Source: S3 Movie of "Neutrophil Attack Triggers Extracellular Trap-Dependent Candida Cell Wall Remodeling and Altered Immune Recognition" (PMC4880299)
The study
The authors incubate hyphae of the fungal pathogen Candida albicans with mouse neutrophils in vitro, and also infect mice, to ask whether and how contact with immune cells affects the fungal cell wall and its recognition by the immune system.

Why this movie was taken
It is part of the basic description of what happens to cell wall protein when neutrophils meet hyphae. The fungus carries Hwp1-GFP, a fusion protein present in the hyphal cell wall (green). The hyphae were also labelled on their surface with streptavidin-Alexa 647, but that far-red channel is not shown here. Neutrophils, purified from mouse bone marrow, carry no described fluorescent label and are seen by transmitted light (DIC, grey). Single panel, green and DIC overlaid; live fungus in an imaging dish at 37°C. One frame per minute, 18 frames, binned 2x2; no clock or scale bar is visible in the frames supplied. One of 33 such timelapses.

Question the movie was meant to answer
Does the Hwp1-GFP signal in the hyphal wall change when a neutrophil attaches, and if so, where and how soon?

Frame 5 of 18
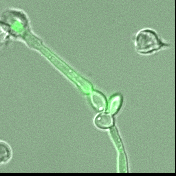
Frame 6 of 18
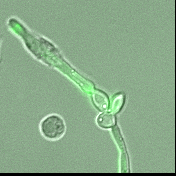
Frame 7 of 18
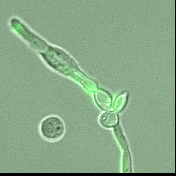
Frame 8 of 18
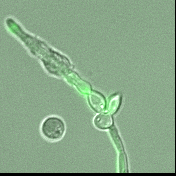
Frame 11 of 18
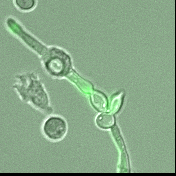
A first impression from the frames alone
Most wall protein is gone before the neutrophil shows any breakdown. Frames show loss from frame 6, deep by frames 8-11, while the first neutrophil is still motile or compact with a sharp outline. Its edge becomes ragged only from about frames 14-15 and the fringe appears from frame 16. Established knowledge: trap release can follow cell lysis or occur quickly from cells that stay intact. Inference: either an early, non-lytic release acts in the cleft, or granule content or oxidants remove Hwp1 first and the trap-like collapse comes later. If traps drive the loss, this order limits which kind.

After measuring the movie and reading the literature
Fungal wall protein fades beneath still-intact neutrophils
Most of the fluorescent wall protein on one Candida filament disappears while the attached white blood cell still has a smooth outline, minutes before that cell visibly falls apart; this full order was seen for one cell, and what removes the signal was not tested.

The deciding tests, a DNA dye, a membrane-integrity dye and DNase or oxidant inhibition in the first minutes, are absent from this movie. What follows is an order of events, not a cause.

A neutrophil meeting a Candida hypha too long to swallow wraps around it. The first reader noticed that wall protein under such a cell is mostly gone before the cell looks damaged. That order is real, for one cell.

In the green-only copy (S4), corrected by two unattacked fungal parts, mid-shaft signal is unchanged at frame 6, then 0.66, 0.48 and 0.36 at frames 7-9, and 0.22 at frame 13. Uncovered shaft nearer the septum stays near 1.0. The neutrophil is elongated and moving at frames 6-8, rounds around a bright vacuole at 9, keeps a sharp outline to 13, blurs at 14 and is fringed by 16. So about half the signal goes before any suspicious change and about three quarters before the edge breaks.

The tip holds near 0.6 while uncovered (frames 8-12), then falls to 0.22 under a second neutrophil that stays smooth to the end. In S1 and S7 another label fades beneath smooth-edged neutrophils within minutes, even on killed fungus. That makes 4 of 4 attached cells with loss under a smooth outline, but only 1 of 4 with a later collapse, and follow-up of the others is short.

Some measurements cut the other way. The tip fell from 0.76 to 0.60, and the distal shaft from 0.44 to 0.28, after the first cell had largely moved off, so loss may lag or spread. Two brief touches gave no clear loss. References jump at frames 7-8, and breakdown was timed by eye.

Visible rupture is not needed, but early trap release in the cleft is not excluded; rapid release by living neutrophils is described, and the Sytox movie is too slow to judge. The paper's streptavidin data partly favour oxidants (gp91phox) and not three serine proteases. Neutrophil oxidants reach engulfed bacteria within seconds. GFP bleaching may exaggerate Hwp1 loss.

The paper already plots the rapid loss, within seconds and ahead of chitin deposition; its trap inhibitors were read out on later remodelling. What remains new is the order relative to collapse, in one cell. Imaging the first five minutes with DNA and integrity dyes, with and without DNase or MPO inhibition, would decide it. PAD4 inhibition would be weak, since these NETs were reported PAD4-independent.

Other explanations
1. Early non-lytic DNA trap release in the cleft: about 20%, not excluded. For: release within minutes by living neutrophils is reviewed for C. albicans (PMC5027203); S5 Sytox-bright pixels 0, 6, 52 in frames 1-3 with a neutrophil body still visible; material left behind could explain the lagging loss. Against: no DNA assayed here; loss within 1-2 min.
2. GFP bleached with Hwp1 still present: about 50% as a contributor, compatible with the best explanation. GFP bleaching in engulfed bacteria is cited in PMC5839695. The S1 Fig legend supports some protein loss for biotin label; Hwp1 itself was not tested.
3. Reversible acid quenching as sole cause: under 10%. No recovery when uncovered; Alexa 647 also lost.
4. Shadowing, focus or light bleaching: under 5% for the main loss. Cleared uncovered shaft stays dark while neighbouring shaft stays near 1.0; a focus shift does add error to single frames.
5. Membrane rupture of cell 1 invisible in DIC: about 10%. Its movement at f6-8 argues against it.

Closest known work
Nearest: PMC4880299 (source, opened). Same loss and kinetics. Left as new: only the order of loss relative to visible neutrophil breakdown, in one cell.
PMC5839695 (opened, passages): neutrophil-like cells oxidise bacterial roGFP within seconds of phagocytosis, needing NOX2 and MPO. Same kind of early oxidant attack; differs in bacterium, internal probe, full engulfment.
PMC5027203 (opened, passages): review; rapid, ROS-independent trap release to C. albicans without loss of viability. No wall-protein timing.
PMC5021349 (opened, passages): neutrophils elongate and crawl along biofilm hyphae, stay viable, no traps. No wall label.
PMC6046457 (title and one passage): hyphae-induced NETs of mouse bone-marrow neutrophils, PAD4-independent.
PMC6834254 (abstract only): NADPH-oxidase-independent NETs via dectin-2.

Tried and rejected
Shadowing (cleared shaft stays dark uncovered), reversible quenching (no recovery f8-12), drift (re-registered on septum and tip), global bleaching (two references), noise (off-hypha strips). DIC local-variance bands as an objective breakdown score failed: they change with rounding and the second cell, so breakdown time rests on sight. S5 for DNA timing: too coarse. Strict confinement to contact was my first wording; lagging loss at the tip and distal shaft made me narrow it.

